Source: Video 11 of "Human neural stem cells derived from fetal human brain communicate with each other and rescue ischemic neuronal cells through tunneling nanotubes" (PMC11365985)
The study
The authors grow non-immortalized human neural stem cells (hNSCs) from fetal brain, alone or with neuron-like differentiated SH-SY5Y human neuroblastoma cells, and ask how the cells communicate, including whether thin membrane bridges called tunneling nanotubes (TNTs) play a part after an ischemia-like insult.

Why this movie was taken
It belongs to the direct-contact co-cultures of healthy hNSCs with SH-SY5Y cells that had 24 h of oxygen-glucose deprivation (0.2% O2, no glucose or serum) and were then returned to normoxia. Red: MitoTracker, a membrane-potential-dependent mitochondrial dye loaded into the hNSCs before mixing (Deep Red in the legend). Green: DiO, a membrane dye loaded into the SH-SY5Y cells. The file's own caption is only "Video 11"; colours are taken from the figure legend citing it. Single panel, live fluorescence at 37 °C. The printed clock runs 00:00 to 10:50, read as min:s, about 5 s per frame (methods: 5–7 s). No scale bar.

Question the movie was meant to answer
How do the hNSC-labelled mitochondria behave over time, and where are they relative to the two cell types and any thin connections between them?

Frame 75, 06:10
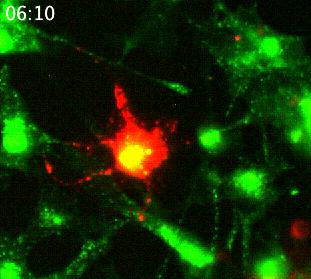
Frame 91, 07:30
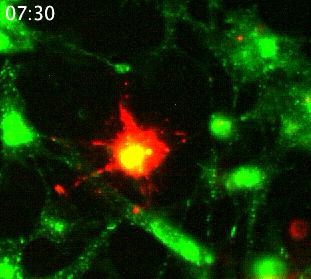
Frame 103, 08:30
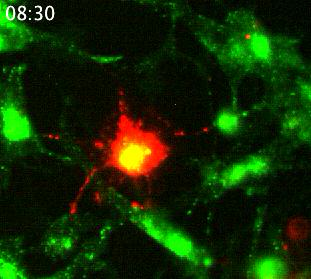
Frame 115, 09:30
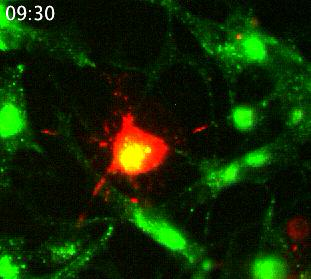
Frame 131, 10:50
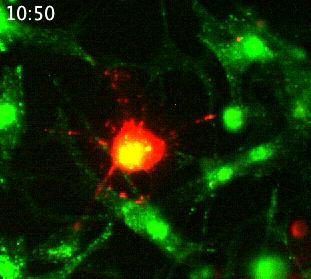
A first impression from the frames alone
A compact SH-SY5Y body elongates into a dumbbell and parts into two bright bodies, possibly a division. Seen: the body is a compact oval until about 07:40, stretches and bends at 08:00-08:20, becomes two-lobed by 08:30-08:55, and is two separate bright bodies joined by dimmer DiO signal by 09:30-10:10. The notes do not describe this. Known: mammalian mitosis and cytokinesis normally take tens of minutes to over an hour. Inference: if this is a division, about 1.5 clock units fits hours:minutes far better than min:s, so it bears on the clock doubt. Caution: until about 03:40 the region already showed two adjoining lobes, which later pooled into one. Two overlapping cells sliding together and apart, or a nucleus and organelle mass separating inside one cell, could look the same.

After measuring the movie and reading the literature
Apparent cell division probably two overlapping cells
One green body that seems to split in two is most likely the dye of two neighbouring cells coming together and parting again, because matched phase-contrast movies show two cells from the start and no visible sign of a division.

What cannot be tested comes first: without a nuclear dye, a z-stack or raw metadata, the two dye masses cannot be followed individually through their merge, and my automated score for mitotic rounding failed on its own positive control. This is one event in one field.

The shape change is real. The green body is compact at about frames 70-92, bends, becomes two-lobed, and is two bodies from frame 113. Separation grows from 25 to 43 pixels between frames 103 and 127. No splice explains it.

Reading it as a division is not supported. Videos 12 and 13 are the same frames with phase contrast added, which is the test the reader asked for. They show two SH-SY5Y cells side by side from frame 1, one DiO mass in each. A bright boundary lies between the masses in 34 of 34 frames tested from 1 to 67. The masses then close in and merge. During the merge the lower cell is still visible in phase with its processes, and total dye stays at 145,000-157,000 from frame 1 to 103, so neither mass vanished. I saw no rounding, plate or furrow. In published phase-contrast work, cells round up and brighten before mitosis, and these cells had 7 days of retinoic acid.

Two measurements go against the simple picture of two cells passing each other. The boundary is present between the late lobes in only 1 of 14 frames, and the share of dye below the bright line falls from about 0.43 to 0.02 by frame 97. The lower cell's dye-rich region may have slid over the upper cell, but it may also have been rearranged within the cells. I therefore put overlap of two cells at about 80%, rearrangement without division at 12%, division at 4%, fusion or dye transfer at 3%.

Because no division is shown, the event does not bear on whether the clock is minutes or hours. Figure 7B labels minutes. Videos 9 and 10 step 15 units per frame against the 5-7 s of the methods, which is a separate reason to ask for metadata.

The paper does not discuss the event. Figure 7B shows the two adjoining lobes but not the split, and Figure 6 and Supplementary Figures 1-3 show nothing of it. The likely answer is ordinary: moving, overlapping cells seen in projection. Nothing new is claimed.

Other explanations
(1) Mitosis and cytokinesis of one cell. For: compact body to dumbbell to two bodies; total DiO conserved, which does not discriminate. Against: two DiO masses with a phase boundary in 34 of 34 early frames; no rounding, plate or furrow seen; cells had 7 days of retinoic acid, which lowers but does not exclude division. About 0.04.
(2) Rearrangement of dye-rich organelles inside one or both cells, without division. For: late boundary in only 1 of 14 frames; below-line dye falls to 0.02. Against: total DiO is flat, so a version in which the second cell simply loses its dye is not supported. About 0.12.
(3) Fusion or dye transfer between the two cells, then separation of the contents. For: same late findings, flat total. Against: no membrane opening or mixing is shown. About 0.03.
(4) Focus or clipping alone. Clipping helps hide the valley, but phase shows real cell movement. About 0.01.

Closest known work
Nearest opened: PMC6414815 (passages), mitosis detection in phase contrast: cells round up and brighten immediately before mitosis; average 51 min (MIA PaCa-2) and 58 min (HeLa) in untreated controls. Same: criteria for calling a division in a time-lapse. Differs: other cell lines, and those signs are not seen here. PMC3521006 (passages opened): SH-EP and SK-N-BE(2)-C neuroblastoma time-lapse with labelled histones, 35-40 min interval, cycle about 31-35 h; it does not treat two dye masses overlapping. PMC4139617 (abstract only): overlapping neuroblastoma cells confuse counting, in tumour images. PMC3522601 (abstract only): soma translocation in Schwann cells. Nothing is left as new.

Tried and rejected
Linking early and late lobes by two-Gaussian tracking: first fit disturbed by a neighbouring cell and the backward track was lost before f97; masked refit works at both ends but does not resolve f73-97. Halo score for rounding: failed on its positive control, since the round neighbour scored 0.09, 0.23, 0.06, 0.04 and the subject 0.09, 0.07, 0.10, 0.10; discarded, so absence of rounding rests on viewing only. Dye loss by one cell: total DiO flat. Using the event to settle the clock: dropped, as no division is shown; the clock is not settled. Videos 9 and 10 advance 15 units per frame against 5-7 s in the methods.

